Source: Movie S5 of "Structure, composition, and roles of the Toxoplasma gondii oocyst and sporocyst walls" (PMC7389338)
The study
A review of how the walls of the T. gondii oocyst (the stage shed in cat faeces) and of the sporocysts inside it are built, and what they do in the environment and in the host. A sporulated oocyst measures about 11 × 13 µm and holds two ellipsoidal sporocysts (about 6 × 8 µm), each containing four banana-shaped sporozoites and a residual mass. The supplementary movies show oocysts and sporocysts under mechanical or chemical treatment in vitro.

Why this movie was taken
It follows oocysts in excystation fluid, used to partly mimic the host digestive tract. The companion Movie S2 used three-month-old VEG strain oocysts, gently sonicated beforehand; it is not stated whether this movie comes from the same recording. Single greyscale transmitted-light view, with no fluorescent marker. The printed clock gives seconds after adding the fluid and runs from 525 to 824 s, about 1 s per distinct frame; many file frames are duplicates. Scale bar 10 µm.

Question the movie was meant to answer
What happens to the oocysts, their walls and their contents during incubation in this fluid, when and where?

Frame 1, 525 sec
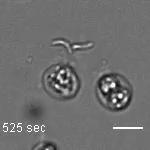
Each sporulated oocyst is a nested container. Its outer wall, known from other work to be a tough layered shell of cross-linked proteins, glucan and lipids, encloses two sporocysts, each holding four sporozoites. The sporocyst wall is built differently, from curved plates joined at sutures. In coccidians of this type, bile salts and proteases make those sutures open and the plates curl inward, freeing sporozoites that must then get past the oocyst wall to reach the gut epithelium. The experiment asks how each barrier gives way in a fluid that partly mimics digestion.

At 525 s the oocysts are at different stages. The right-hand one still keeps its contents in two compact, refractile masses, consistent with two closed sporocysts. Its neighbour has lost that two-part order: elongated and curved bodies fill its interior, so its sporocysts have probably opened and left sporozoites loose inside a wall that still holds a nearly round outline. Two slender, banana-shaped sporozoites already lie free just outside this oocyst, with fine granular material between them and its wall. They probably left through an opening on that side, but their exit was not filmed here and no gap is resolved. A third oocyst is only partly in view.

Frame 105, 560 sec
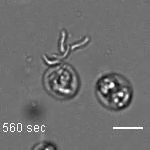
Sporozoites are leaving the neighbouring oocyst through one small site in its wall, which supports the earlier guess that the first pair left from that side. None is emerging at 546 s; a first tip shows at 547 s, two project from the same point of the pole facing the free pair at 548 s, and by 549 s roughly 5-7 µm of each is already outside. The bodies therefore pass at about 2-3 µm/s, while their near ends linger: the second of them stays close to the exit until about 557-560 s. That makes four of the eight expected.

Before this, the sporozoites inside changed arrangement every second or two, and the two outside bent and turned, so these are probably live parasites pushing out by their own actin-myosin motility. Flow from the opening could help, but the wall keeps its rounded outline, which argues against bursting or wholesale digestion. It more likely has a local breach, though the gap itself is unresolved. The interior now looks emptier, with elongated bodies still along the wall opposite the exit.

The intact oocyst beside it still holds two compact masses: the same fluid has not visibly opened its sporocysts.

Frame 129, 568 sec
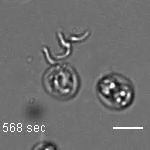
The second pair of sporozoites has now cleared the exit, and no fifth follows in these 8 s, so release comes in short bouts, not as one steady outpouring. One sporozoite draws off the wall and curls into a tight C, its far end meeting the first pair; the other swings upright and its near end slides aside from the exit pole. Their changing curvature points to live, flexing cells, although drift could contribute to the swinging. None travels far. Known gliding needs adhesion to a surface, so these may lack a good foothold, or may be held together by residual material at their touching ends.

Inside, the remaining sporozoites keep rearranging: an elongated profile appears along one side wall by 564 s, while the bright body opposite the exit looks shorter, perhaps from turning out of focus. The wall keeps its size and outline after four exits, consistent with a stiff shell that does not depend on its contents for shape. The intact neighbour still shows two compact masses.

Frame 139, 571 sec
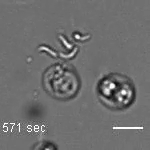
The four freed sporozoites are still flexing and are now moving apart, while no fifth leaves the oocyst. The tightly curled one opens within about a second into a shallower arc, and its far end comes away from the first pair. The other recent escapee swings down from upright to slanting, with its near end back beside its sister's, close to the exit. One of the first pair now looks shorter with a round, bright end, probably because it is tilting out of the focal plane. The separation weakens my earlier idea that residual material tied the touching ends together. Weak footing on the substrate remains a plausible reason why they bend but make little headway.

Inside, the remaining sporozoites rearrange almost completely between 568 and 569 s, when elongated profiles give way to scattered bright spots. The intact neighbour looks unchanged across that second, so the parasites themselves moved, probably turning end-on. The fainter, granular interior at 571 s is different: the neighbour blurs then too, so a focus shift explains much of it, and nothing shows parasites breaking down. The oocyst wall and the neighbour's two closed masses persist.

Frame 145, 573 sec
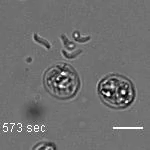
One freed sporozoite now makes clear headway. The escapee that had lain beside its sister near the exit breaks contact and shifts roughly 3 µm outward within about a second, arching and then re-straightening by 573 s. Its companions move much less, so uniform flow is unlikely. The hop is faster than the 1-2 µm/s usually given for T. gondii gliding (PMC3323635) and it does not continue, so a detached cell flicking or rolling itself sideways is as likely as gliding. Either way it weakens my idea that poor footing holds them all back. No fifth sporozoite leaves.

The focal plane shifts at 573 s, inverting the sporozoites' contrast. Elongated profiles reappear inside the oocyst, so parasites remain there. Its wall stays a continuous rounded outline, but a small dark forked structure now shows just beneath the exit pole, possibly sporocyst wall remnants or a fold at the breach.

Two freed sporozoites each have a bright round spot at one end, consistent with tips tilted toward the viewer. The neighbour's contents still form two groups.

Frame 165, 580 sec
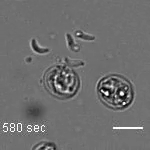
The oocyst releases no clear fifth sporozoite over these 7 s, and the freed sporozoite nearest the exit moves back toward it. This cell goes from an arc to a flatter, reoriented shape and shifts about 3 µm, until one end touches or overlaps the wall by 579–580 s. Movement toward the exit argues against a steady outward jet at this time. Drift or undirected flexing could explain it, and nothing shows the cell re-entering. The farthest sporozoite bends from nearly straight into a deep C by 577 s but hardly advances, so bending alone does not produce travel.

Inside, the remaining parasites probably keep turning: at 577 s a long, straight profile points toward the exit pole, but by 580 s the bodies lie around the interior. The forked structure beneath the exit does not keep its shape, which weakens my suggestion of a fixed fold. Small grains appear just outside the exit at 579–580 s, perhaps residual material or an emerging tip. The neighbour's two masses remain closed.

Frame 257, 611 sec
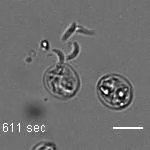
A fifth sporozoite is now leaving the same oocyst, through the same pole as the filmed pair, about 50 s after that pair got out. Nothing projects at 609 s, yet at 610 s about 5 µm of curved body stands outside the wall, with its rear end still at the exit; at 611 s it is little further out. Once a sporozoite engages the existing breach, most of its body passes within about a second, so the long wait more likely reflects finding and entering the breach than further wall digestion. Long profiles inside pointed toward this pole at 600 s without an exit following, which fits repeated searching. The sporozoite lying across the exit had already begun swinging upright and moves further aside as the fifth appears, perhaps pushed by it.

The outlying sporozoite tilts up, lies flat again by 595 s, then appears as a compact bright spot at 611 s, probably standing on end. This supports tilt as the source of the bright tips and resembles known upright twirling, though tumbling is possible.

The wall keeps its outline, and elongated bodies remain inside. The neighbour's two masses stay closed.

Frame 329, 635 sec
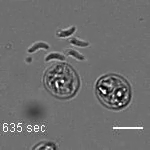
The fifth sporozoite finishes leaving slowly after a fast start: most of its body was out within a second at 610 s, yet its rear stays at the exit through about 628 s before it clears, by 632 s, and lies curved across the outside of the pole by 635 s. The filmed pair also came out quickly, but their rears cleared in about 12 s or less. Getting into the breach is therefore not the only slow step; letting go of it can be slow too. A snug opening gripping the rear, or weak propulsion once the front loses the wall as a foothold, could explain this, and so could a cell that is already out but resting its end against the wall.

Five of the expected eight are now outside, all within about 15 µm of the wall. The one standing on end at 611 s lies flat as an intact arc from 615 s, confirming it had tilted rather than rounded up. The others flex and reorient with little net travel.

Inside, the contents rearrange by 615 s, then change less, so the remaining parasites may be quieter or hemmed in. A narrow line beneath the exit around 627-631 s could be a wall fold or sporocyst remnant. The wall holds its outline; the neighbour remains closed.

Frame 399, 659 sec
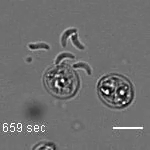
No sixth sporozoite leaves in these 24 s, while two of the five freed cells work their way around the outside of the exit pole. The one nearest the intact oocyst arches by 639 s, then slides steadily about 4-5 µm down beside the wall with its curve kept, near 0.2-0.3 µm/s. That is slower than gliding typically reported for these parasites, so weak traction or drift assisting flexing are both possible. The fifth sporozoite shifts the same way more modestly, one end touching the wall by 659 s, while the outlying cell barely travels, so uniform flow alone cannot explain this.

The farthest sporozoite's bright tip disappears as it spreads into a deep C by 651-655 s, again fitting tilt, and its neighbour swings to meet it.

Inside, bright spots hold nearly constant positions, more like residual-body material than moving parasites. The wall looks blurred and grainy at the exit by 659 s, perhaps the breach, extruded residue or another tip. The intact oocyst shifts slightly but keeps two closed masses.

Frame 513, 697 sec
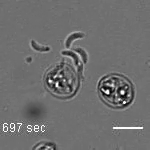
Release has stalled: no sixth sporozoite emerges, almost 90 s after the fifth first appeared. The five freed cells flex and roll, but gain little ground. The outlying one lies convex away from the oocyst until about 690 s, then curves the opposite way by 697 s. Apicomplexan sporozoites hold a curved shape with subpellicular microtubules, so it probably rolled about its long axis, although active bending is possible.

Another sporozoite drops about 4-5 µm from its deeply curved companion toward the pole, changing apparent length and curvature as it goes. The fifth slides a couple of micrometres along the pole, and the one nearest the intact oocyst turns against the wall. By 697 s the three nearly overlap. Convergence back onto the shell suggests undirected motility or weak drift, not expulsion.

Inside, bright spots hardly move after 665 s, supporting residual material or quiet parasites. The grainy projection at the exit persists without lengthening, so an emerging tip is less likely than wall edge or residue. The neighbour remains closed.

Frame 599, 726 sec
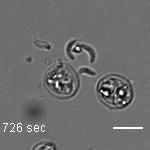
The oocyst releases no sixth sporozoite. The convergence of freed cells on the wall reverses, which fits undirected flexing and weak attachment better than a steady drift toward it. The sporozoite lying along the side of the wall peels away: by 712 s its front bends outward while the rest still follows the wall, it pivots on that contact until about 721 s, and by 726 s it lies free between the oocysts. It could look like an exit through the side wall, but there are still five cells outside. Its rear may adhere loosely to the wall.

Its neighbour moves off only a couple of micrometres and touches the most curved cell end to end by 721 s. By 726 s one of the group is reduced to a compact bright spot, probably standing on end, as the outlier did at 611 s. The outlier now looks pale with one dark end; tilt is likeliest, though damage to the cell cannot be excluded.

Inside, the contents and exit projection barely change, and the intact oocyst stays closed.

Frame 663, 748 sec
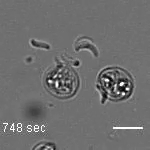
A freed sporozoite now engages the wall of the intact oocyst. Its leading end reaches that wall by 733-737 s, then the cell draws back and foreshortens by 744 s. At 747 s it is a full-length curved cell again with one end against the wall, and at 748 s it lies along the oocyst's lower flank, about 7 µm from where it was at 746 s. That is more than 3 µm/s, above the 1-2 µm/s usually given for T. gondii gliding (PMC3323635). Within that last second the oocyst moves about 3 µm the opposite way and turns by roughly 20 degrees, while the opened oocyst stays put, so uniform flow is unlikely. The sporozoite probably gripped the wall and pushed back against it as it moved off, displacing a loosely attached oocyst. Nothing suggests that it entered or came from this oocyst, which keeps two masses.

The outlier is a dark, intact arc again by 729 s, so its pallor was optical, not damage. The compact bright spot becomes a coil, then an elongated cell, confirming that it stood on end. Five sporozoites remain outside. One lies near the exit with its faint body overlapping the projection there, and the opened oocyst's contents barely change.

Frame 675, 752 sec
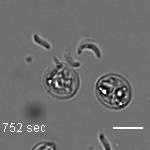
One freed sporozoite now leaves the oocysts behind, showing that these cells can travel as well as flex. It rounds the lower flank of the intact oocyst at 749 s, detaches by 750 s, changes from straight to arched to straight, and reaches the field edge by 752 s. It covers about 16 µm in 4 s, near 4 µm/s, roughly twice the speed usually given for T. gondii gliding (PMC3323635). Its steps stay similar after it leaves the wall, so it probably grips the substrate, while its companions' near-stillness argues strongly against bulk flow.

The intact oocyst swings back as the sporozoite passes beneath it: at 749 s it has reversed the previous second's 3 µm displacement and overshot slightly to the side, and from 750 s it rests within about 1 µm of where it began, keeping a turn of some 10-15 degrees. This looks more like rocking about a loose attachment than free rolling, with the parasite pushing it one way and then dragging it back; elastic recoil of the attachment could do the second part. Its two masses stay closed.

At the opened oocyst, the pale cell swings level as a curved sporozoite, separate from the projection, which persists. A second, fainter cell lies against the most curved one, so five sporozoites are still free.

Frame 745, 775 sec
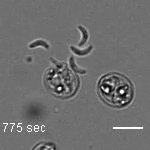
The opened oocyst has been still for over a minute, but its interior now rearranges abruptly. Between 771 and 775 s its brightest body disappears from beside one wall and a similar one appears opposite the exit, while the projection at the exit reaches about 4 µm at 774 s and then pivots toward the outlying sporozoite, looking shorter again at 775 s. This timing suggests a connection with something inside, possibly a sixth sporozoite pushing at the breach. A wall flap moved by the contents, or slight rolling of the oocyst, would also fit. The gain in length is not held and may be tilt, so no exit is established.

Outside, the most curved cell and its overlapping companion separate by 756 s. The traveller slows sharply at the field edge after 752 s, then is gone by 767 s, so its gliding is intermittent. Both separated cells reverse their direction of curvature between 759 and 763 s while keeping their arc shapes, which favours rolling of stiff, curved bodies over bending. They then stay near each other. The neighbouring oocyst's two masses remain closed.

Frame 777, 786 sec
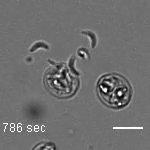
The parasites still inside the opened oocyst become active again, but no sixth sporozoite gets out. The brightest body leaves the side opposite the exit by 779 s, long profiles line up toward the exit pole by 781 s, and a bright body reaches just beneath it at 782 s. By 786 s the contents have rearranged once more. The wall and the base of the projection stay put, so whole-oocyst rolling, which I allowed at 775 s, is unlikely. The earlier stillness therefore reflected at least some paused parasites, not just inert residue. They probably search the interior without entering or passing the breach. The projection's tip swings and fades but gains no length, fitting a hinged wall flap or residue, though a trapped sporozoite tip remains possible.

Outside, one sporozoite goes from a broad arc to a compact bright coil between 779 and 781 s and holds it, probably upright on one end. The cell at the pole swings upright, and the farthest shifts a couple of micrometres. The neighbouring oocyst stays closed.

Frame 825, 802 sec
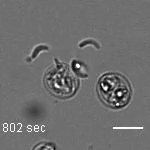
The opened oocyst still releases no sixth sporozoite, although the parasites inside keep moving. Their profiles change repeatedly, and by 797-802 s elongated bodies lie along the bottom and the side wall nearest the intact oocyst. The projection at the exit swings upright and shortens by 791 s, leans back and looks longer by 797 s, then turns upright again by 802 s. This to-and-fro about a fixed base shows a flexible attachment, not steady emergence. Moving parasites may be nudging a flap or residue, but a trapped tip remains possible.

Outside, the coiled sporozoite moves about 4 µm toward the cell at the pole while still foreshortened, shrinking to a ring with a bright spot by 797-799 s. By 802 s the two overlap, their curves enclosing a lens-shaped space, so the coil has probably begun tipping over rather than fusing with its neighbour. The farthest sporozoite straightens by 797 s, then arches again by 802 s, which fits rolling or flexing. The intact oocyst keeps two closed masses.

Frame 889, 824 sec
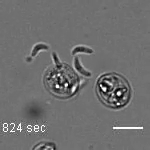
A sixth sporozoite is now the best explanation for the projection at the exit. It looks about 3 µm long until 808 s, 4.5-5 µm at 809 s, and then keeps that length, a steady direction and a dark, slender, sporozoite-like profile to 824 s. Because it had already looked about 4 µm long for moments at 774 and 798 s, part of this one-second jump is probably tilt into the plane of view. Still, the new length and darkness last, which weakens my preference for a flap or residue. The cell would be stalled partway through a snug breach, as the fifth was; a swinging flap that has tilted into view remains possible.

The coiled sporozoite separates from its companion, ruling out fusion. Its bright spot reaches the wall by 809 s, then it appears to uncoil and work along the flank, leaving a bright body and a pale wedge straddling the outline by 824 s. It probably passes over or under the shell out of focus; nothing shows a second breach or re-entry.

Inside, elongated profiles give way to grains and bright spots, perhaps because parasites turned or left the focal plane. The intact oocyst ends the movie with both masses closed: the same fluid and time gave very different outcomes, so its barriers had probably not been weakened equally.

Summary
The sporulated oocyst holds its sporozoites behind two barriers, the sporocyst walls and the outer oocyst wall. In one oocyst the two-sporocyst order was already gone at 525 s, with two sporozoites lying free beside it. Its sporocysts had probably opened, but neither that nor the first exits were filmed. A second pair came out through one pole from 547 s, most of each body within about 2-3 s, and both were free by about 560 s. A fifth appeared there at 610 s, again mostly out within a second, but its rear left the exit only at about 628-632 s. Release then stalled, although the parasites inside became active again from about 775 s. A projection at the exit, about 5 µm long from 809 s, is probably a sixth sporozoite stuck partway; a wall flap remains possible.

The shell kept its rounded outline throughout, so a local breach fits better than bursting or wholesale digestion. Freed sporozoites mostly flexed and rolled near it, but one travelled off at about 4 µm/s (748-752 s). The neighbouring oocyst kept two closed masses to 824 s.

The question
The movie answers the question partly. It shows clearly that live-looking sporozoites leave an oocyst one or two at a time through one site, with long pauses, while the outer wall keeps its shape (547-560 s and 610-635 s; compare 525 with 824 s). It also shows that an oocyst in the same fluid can stay closed for the same period (525, 659, 824 s).

It does not show when or how the oocyst wall was breached or the sporocysts opened, because both came before 525 s and the gap is unresolved. Without an untreated control, and with possible prior sonication, the breach cannot be attributed to the fluid. Other work reports that pepsin, trypsin and bile salts do not significantly affect the oocyst wall, while bile salts at 37 °C appear to open sporocysts (PMC7248298). Companion Movie S4 fits two separate barriers: sporozoites come loose inside another oocyst at about 280 s and are still enclosed at 515 s. The third oocyst is mostly out of view.

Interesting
1. Exit has a fast and a slow part. About 5 µm of body came through within 1-2 s in the filmed pair and the fifth, but the rear lingered for up to about 12 s in the pair and about 20 s in the fifth, and the projection persisted for more than a minute. Finding the breach and releasing the rear may limit escape even after sporocysts open. Confidence is moderate. Wall-labelled three-dimensional imaging could measure the gap, and actin inhibitors such as cytochalasin D could test whether exit needs parasite motility.

2. The intact oocyst rocked as one sporozoite set off from its wall: it moved about 3 µm away and turned about 20 degrees between 747 and 748 s, came back by 750 s, and settled within about 1 µm of its starting place, while the opened oocyst stayed put. The parasite may grip the wall and push against a loosely tethered oocyst. Confidence is moderate, from one event. Faster imaging with beads as flow tracers, with and without motility inhibitors, would test this.

3. One sporozoite glided away while its siblings stayed close, at about twice the 1-2 µm/s usually given for T. gondii gliding (PMC3323635). Individual activation or substrate contact may differ, but confidence is low. Tracking many sporozoites on adhesive and non-adhesive surfaces, with calcium reporters, could separate these explanations.

